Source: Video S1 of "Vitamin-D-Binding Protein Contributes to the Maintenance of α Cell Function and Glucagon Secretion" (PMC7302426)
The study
The authors ask what vitamin-D-binding protein (DBP) does in pancreatic islets, comparing islets from DBP−/− knockout mice with those from DBP+/+ littermates, and also examining human pancreas sections.

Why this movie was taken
It is a calcium recording of one isolated islet, most likely DBP+/+ (the control), cropped from a larger field. The islet is loaded with the calcium dye Fura2 and imaged on a spinning disk microscope with a 10x objective. Traces in the paper use the 340/385 ratio; whether these greyscale frames show the ratio or one wavelength is not stated, so which way brightness follows calcium is unsure. The islet is in 0.5 mM glucose, then 0.5 µM epinephrine is added at an unstated frame. Single panel, 399 frames, playback 40 frames per second; real frame interval and scale are not given.

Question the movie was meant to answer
How does calcium activity in cells of the islet behave at low glucose and after epinephrine is added?

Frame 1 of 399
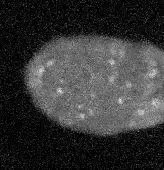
This mouse islet is a small endocrine organ of electrically coupled beta cells, which secrete insulin, with fewer alpha cells (glucagon) and delta cells (somatostatin), typically concentrated toward the rim. Glucose sets which cells fire. At 0.5 mM, beta cells make little ATP, so their KATP channels stay open, the membrane stays hyperpolarised and calcium channels stay shut. Alpha cells do the opposite: in low glucose they fire action potentials, and calcium entering through voltage-gated channels drives glucagon release. Epinephrine, the hormone of the counter-regulatory response, is known to stimulate alpha cells further through adrenergic receptors and cAMP, while restraining beta cells. Adding it therefore tests whether alpha cells can respond, and the comparison with knockout islets asks whether they need DBP, a protein that also binds actin monomers.

At the start, most of the islet has an even, moderate Fura2 signal, consistent with a quiet beta-cell majority. Scattered single cells or small clusters stand out, several near the margin and others deeper. They are probably alpha cells already active in low glucose, if brightness rises with calcium here. One frame cannot separate calcium from uneven dye loading or dying cells; flickering over time would.

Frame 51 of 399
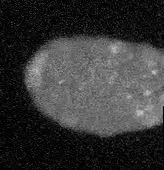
Scattered cells are switching on and off on separate schedules, as expected of alpha cells firing in low glucose, but their number is now falling. Some 20–26 are bright until about frame 30, and only about a dozen by 51. One deep cell stays bright to about frame 26 and is dark by 34, while a close neighbour climbs to its peak near 38. A cell near the upper margin strengthens from about frame 26. One in the small group by the lower margin is dark by 18, and cells at the rounded end drop out between about 35 and 50. Another near the lower margin stays bright throughout. These changes make fixed differences in dye loading or cell death a poor explanation for most bright spots, and favour brightness rising with calcium. Delta cells could contribute.

So many losses within some 20 frames are more than a lull in one cell and hint at a shared fall in drive to the alpha cells, perhaps paracrine or from the bath. The islet's outline and the constant cell stay sharp, so focus drift explains this poorly. The surrounding majority stays even and steady, consistent with beta cells held silent by open KATP channels. Nothing marks an epinephrine response.

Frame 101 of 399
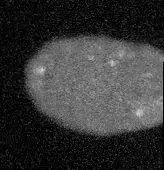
The probable alpha cells have sunk to a low level of firing: the decline that was under way at frame 51 runs on to about frame 70, leaving some five to ten active cells at a time through 101. The cell near the upper margin fades by about 60 and is lost by 68. Two cells toward the cropped end also go quiet, one by 59 and the other by about 70. The survivors keep their own schedules. A deeper cell below the upper margin lights at about frame 72 and flickers on through 101. A dimmer neighbour joins it from about 80, and another flashes only near 84. Such mixed durations would fit bursts of calcium entry of different lengths, ended by channel closure and calcium pumping.

One cell near the lower margin never dims, so it may hold high calcium, carry extra dye or be damaged. At the rounded end, a distinct cell shows around 60–75 and again from 94, so the earlier loss there was not lasting defocus.

The probable beta-cell majority stays even, and a falling count is the opposite of what epinephrine should do to alpha cells, so it has probably not acted yet.

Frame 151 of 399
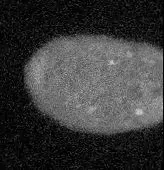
The probable alpha cells keep firing independently, and one deep pair shows this most clearly. The deep cell that was bright at frame 101 is quiet from about 109 to 126 while its immediate neighbour is lit. Both show at 134, then only the first remains through 151. Such re-firing fits repeated bursts, with calcium cleared between them. Another cell below the upper margin also returns at 118 after fading, and is lost again by 126.

At the rounded end, one cell stays bright to about 134 as the signal around it rises, probably from adjacent cells. By 138 it has softened into a diffuse glow that is weak by 151. Other cells remain sharp, so falling calcium is plausible, but local tilt or focus drift could contribute.

More cells are bright around 109–126 than at 143, but this modest rise does not last and is no clear epinephrine response. The probable beta-cell majority stays even from place to place but brightens slowly, by about 5% since frame 90, without more cells firing. That is too small and gradual to read as beta-cell firing, and slow dye or background change could produce it. The cell near the lower margin still never dims.

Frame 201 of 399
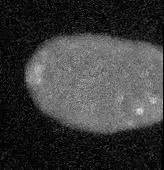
The probable alpha cells continue to fire independently, with activity now at the rounded end and near the cropped end. The deep cell that relit around frame 134 stays bright to about 182, then is lost in the background through 201. Its neighbour nearer the upper margin fades between about 184 and 200. This ends one of the longer active periods since the early decline, probably as calcium entry falls and pumps clear what remains.

At the rounded end, the diffuse signal strengthens by 159 and persists. One cell stands out sharply at 193 and has faded by 201, when a different cell just beside it is brighter. A sharp cell here weakens lasting focus loss as an explanation for the earlier softening, and the glow probably comes from several neighbours or cells just out of focus.

Beside the never-dimming cell, another brightens from about 197. The number of active cells stays low, so an epinephrine response still isn't evident. The probable beta-cell majority remains spatially even, and its slow brightening reaches roughly a tenth above its level at frame 90 by about 190. This is unrelated to how many cells fire, so it is not simply their scattered light.

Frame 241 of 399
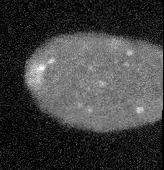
Several separated, probable alpha cells have become active almost together, the first good candidate for an epinephrine response. The islet was first unusually quiet: the cell beside the never-dimming one stays lit to frame 221 and is lost by 228, when little stands out except that constant cell and the rounded-end glow. At 234 a rounded-end cell strengthens and faint cells appear deeper in. By 241 two rounded-end cells are sharp and bright, their surroundings have risen, and others have lit below the upper margin, in the centre and toward the lower side.

Cells this far apart rising together suggest a shared signal from the bath. In other work, epinephrine raises alpha-cell cAMP through beta-adrenergic receptors, promoting calcium entry and store release. Chance overlap remains possible until the activity persists. Refocusing is less likely, since the never-dimming cell does not brighten. The probable beta-cell majority stays even, as expected at low glucose with or without epinephrine.

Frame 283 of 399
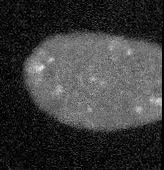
A shared stimulus, possibly epinephrine, has probably reached the alpha cells. The rise seen at frame 241 persists, and the active number doubles from about 12 to 24 by 262, which chance overlap explains poorly. Many cells that were bright in the opening frames are active again. The rounded-end group is strongest around 248. By 255–262, cells have joined in the centre, below the upper margin and along the lower side, with a small group at the cropped end from 255. A cell just inward of the rounded end starts only at about 262 and peaks near 270. Such staggering could reflect uneven arrival of a hormone or differing delays between receptor binding, cAMP rise and calcium entry.

By 276–283 many central cells have faded and the rounded-end group has shrunk to its brightest members, while the cropped-end group stays bright. The response is thus partly transient, perhaps through calcium pumping and channel inactivation.

The cell I called never-dimming had dimmed by 248, so its signal isn't fixed. The probable beta-cell majority is not flat either: it brightens by a few percent to about 260, then falls below its starting level by 283. The steady cell moves the other way at first, so a change in overall image brightness isn't the whole cause. A small calcium change in many cells or scattered light could be.

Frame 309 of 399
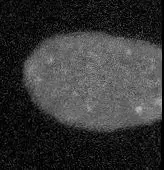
The probable alpha cells are losing the raised calcium of the shared episode at different times, from about 16 active at frame 283 to 9 at 309. The cell just below the rounded-end group fades by frame 292, as does one near the upper margin, and the central cells sink into the background between about 299 and 309. The brightest rounded-end cell holds until 300, then drops sharply by 305. Its inward neighbour is still bright at 305 and weak by 309, while the cropped-end group dwindles to one dimmer cell. Brief firing continues, as one deeper cell lights at 305 and is almost gone at 309.

Endings this scattered suggest that each cell limits its own response, perhaps through receptor desensitisation, emptying of calcium stores or channel inactivation. Something shared is changing as well: the probable beta-cell majority has dimmed across the whole islet, to about 15% below its level near 260, while the surroundings barely change. This could be falling calcium in many cells, less scattered light or a change in the dye signal. Removal of a stimulus can't be judged from the frames.

A cell near the lower margin toward the cropped end remains bright and sharp, so general focus loss or bleaching poorly explains the decline.

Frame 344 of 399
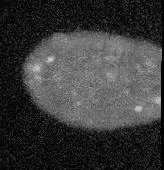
The probable alpha cells fall almost silent and then fire again, so the earlier decline had not disabled them. Active cells dwindle to about four by frame 321, then increase to some 16 by 344. The inward neighbour of the rounded-end group is lost by 315, and only a diffuse glow remains there through 327. A rounded-end cell flashes around 330–334 and dims again, the inward neighbour lights from about 336, and the first cell is strengthening once more by 344. A rounded-end cell also led the first rise, but the interrupted start here makes a fixed order doubtful. Elsewhere, a central cell rises from about 332, and one below the upper margin fades by 321.

Re-firing argues against lasting receptor desensitisation or store depletion, and suits repeated calcium bursts with recovery between them. Fewer cells take part than around 255–262 so far. This could be continuing epinephrine drive, ordinary low-glucose firing or the start of another shared rise.

The probable beta-cell majority takes part in some way: its even signal bottoms out around 313–325 and climbs from about 330, alongside the returning activity. The cell near the lower margin stays bright throughout, making refocusing an unlikely cause.

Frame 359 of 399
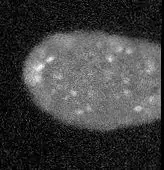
Probable alpha cells across the whole islet have now become active together, completing a rise that began before frame 344. About 16 stood out then, several only faintly, and about 24 do by 355–359. By 347–349 a cell below the upper margin is bright, others have appeared in the centre and along the lower side, and the rounded-end group has spread. Most stay active through 359, and another cell near the upper margin stands out by then.

Such a clustered rise in separated cells suggests a shared stimulus. Epinephrine would fit: in other work it stimulates alpha cells through β1 receptors (PMC13423930) and raises their cAMP (PMC6560012). But the episode at 237–262 recruited about as many cells at a similar pace, and about as many were bright in the opening frames. Size and speed therefore don't show which episode, if either, the hormone caused.

Refocusing is less likely, since the steady cell near the lower margin hardly changes and one at the cropped edge dims as others rise. The probable beta-cell majority also brightens, by about 6% since 344, across the islet. Epinephrine restrains beta cells in other work (PMC13423930), so beta-cell excitation is not the expected cause. Scattered light or a dye change is possible.

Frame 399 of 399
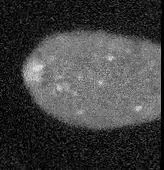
The probable alpha cells hold their shared activation to about frame 379, with some 25 active, then begin to drop out one by one, to about 16 at 392. Recruitment continues at first: a cropped-end cell sharpens by 366, and one deep to the rounded-end group is strong by 372. By 386 one of the pair near the upper margin has faded. The cropped-end cell is still bright at 392 and fades from about 394 to the end. The inward neighbour of the rounded-end group is bright to 398 and dims only in the final frame, too late to call its firing over. The rounded-end group stays bright, the cell below the upper margin persists, and a central cell is newly distinct from about 380.

Separate endings again suggest that each cell limits its own calcium, probably through channel inactivation and pumping. The steady cell near the lower margin stays sharp, so focus loss is an unlikely cause.

The probable beta-cell majority keeps its raised level as cells drop out, so that level is not simply light scattered from them. Whether it reports calcium in the majority isn't known. Both shared episodes began at a similar pace and lost cells over tens of frames, so the frames alone can't settle which one epinephrine triggered. DBP's role needs the knockout comparison.

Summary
In low glucose, the islet's division of labour depends on membrane excitability. Open KATP channels are known to keep beta cells hyperpolarised, while alpha cells fire and admit the calcium that releases glucagon. If brightness follows calcium, the movie fits this in part: scattered, probable alpha cells come and go over an even, probable beta-cell majority. Their activity passes through phases. Some 20–26 are bright until about frame 30, then most fall silent by about 70, leaving few active at a time, on independent schedules, to about 235. Five separated cells start within frames 237–239, and about 24 are active by 262. They drop out at different times to about four at 321. A second shared rise builds from about 331, reaches 24–25 cells by 359–379, then breaks up unevenly. The majority also shifts slowly: it brightens about 10% from 90 to 190, falls by about a sixth from 260 to 313, and rises by a similar amount by 360. This may be a dye, optical or calcium change. Epinephrine could drive either rise through adrenergic receptors and cAMP, but its arrival isn't visible. Scattered endings suggest that calcium entry and clearance are controlled partly cell by cell.

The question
The movie answers this partly. At the start, many scattered cells are active, and this subsides to sparse, asynchronous firing (frames 70–235). Two later episodes, from about 237 and from about 331–344, recruit separated cells more closely together than independent timing would usually give. They are similar in size and pace, and as many cells were bright at the start, so a high count alone doesn't prove an epinephrine response. The companion recording shows rises near similar frames (about 255 and 340) with an islet-wide dip between them, although it is probably a knockout islet. That points to shared steps in the protocol, with the later rise perhaps the better candidate for epinephrine, but neither file marks them. Cell identities, the direction of the Fura2 signal and the genotype remain unconfirmed. Addition times, ratio traces and several islets of each genotype are needed to judge size, timing and dependence on DBP.

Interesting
First, the rounded-end cells repeatedly act as a group, at the start and in both later rises. They may share excitability, local signals or simply form a dense cluster of alpha cells. I'm moderately confident of the grouping, but not of any leader: one cell led by only a few frames in the first rise, and flashed then dimmed before the second. Faster ratio imaging, then glucagon staining and receptor blockers, would test this.

Second, one cell near the lower margin stays bright throughout, losing about a third of its contrast between 221 and 248 and regaining much of it by 300. It may be a persistently active alpha or delta cell, or a damaged one. The persistence is clear, the cause isn't. Calcium-channel block, a viability dye and hormone staining would separate these.

Third, the islet-wide signal changes independently of the firing count before 235 but rises and falls with it afterwards. A bath change acting on all cells would fit, as would slow calcium changes in beta cells, or optical effects. Confidence is low, because this rests on display-scaled grey levels. Separate 340 and 385 traces from stained beta cells, with solution changes marked and a recording without epinephrine, would test it.

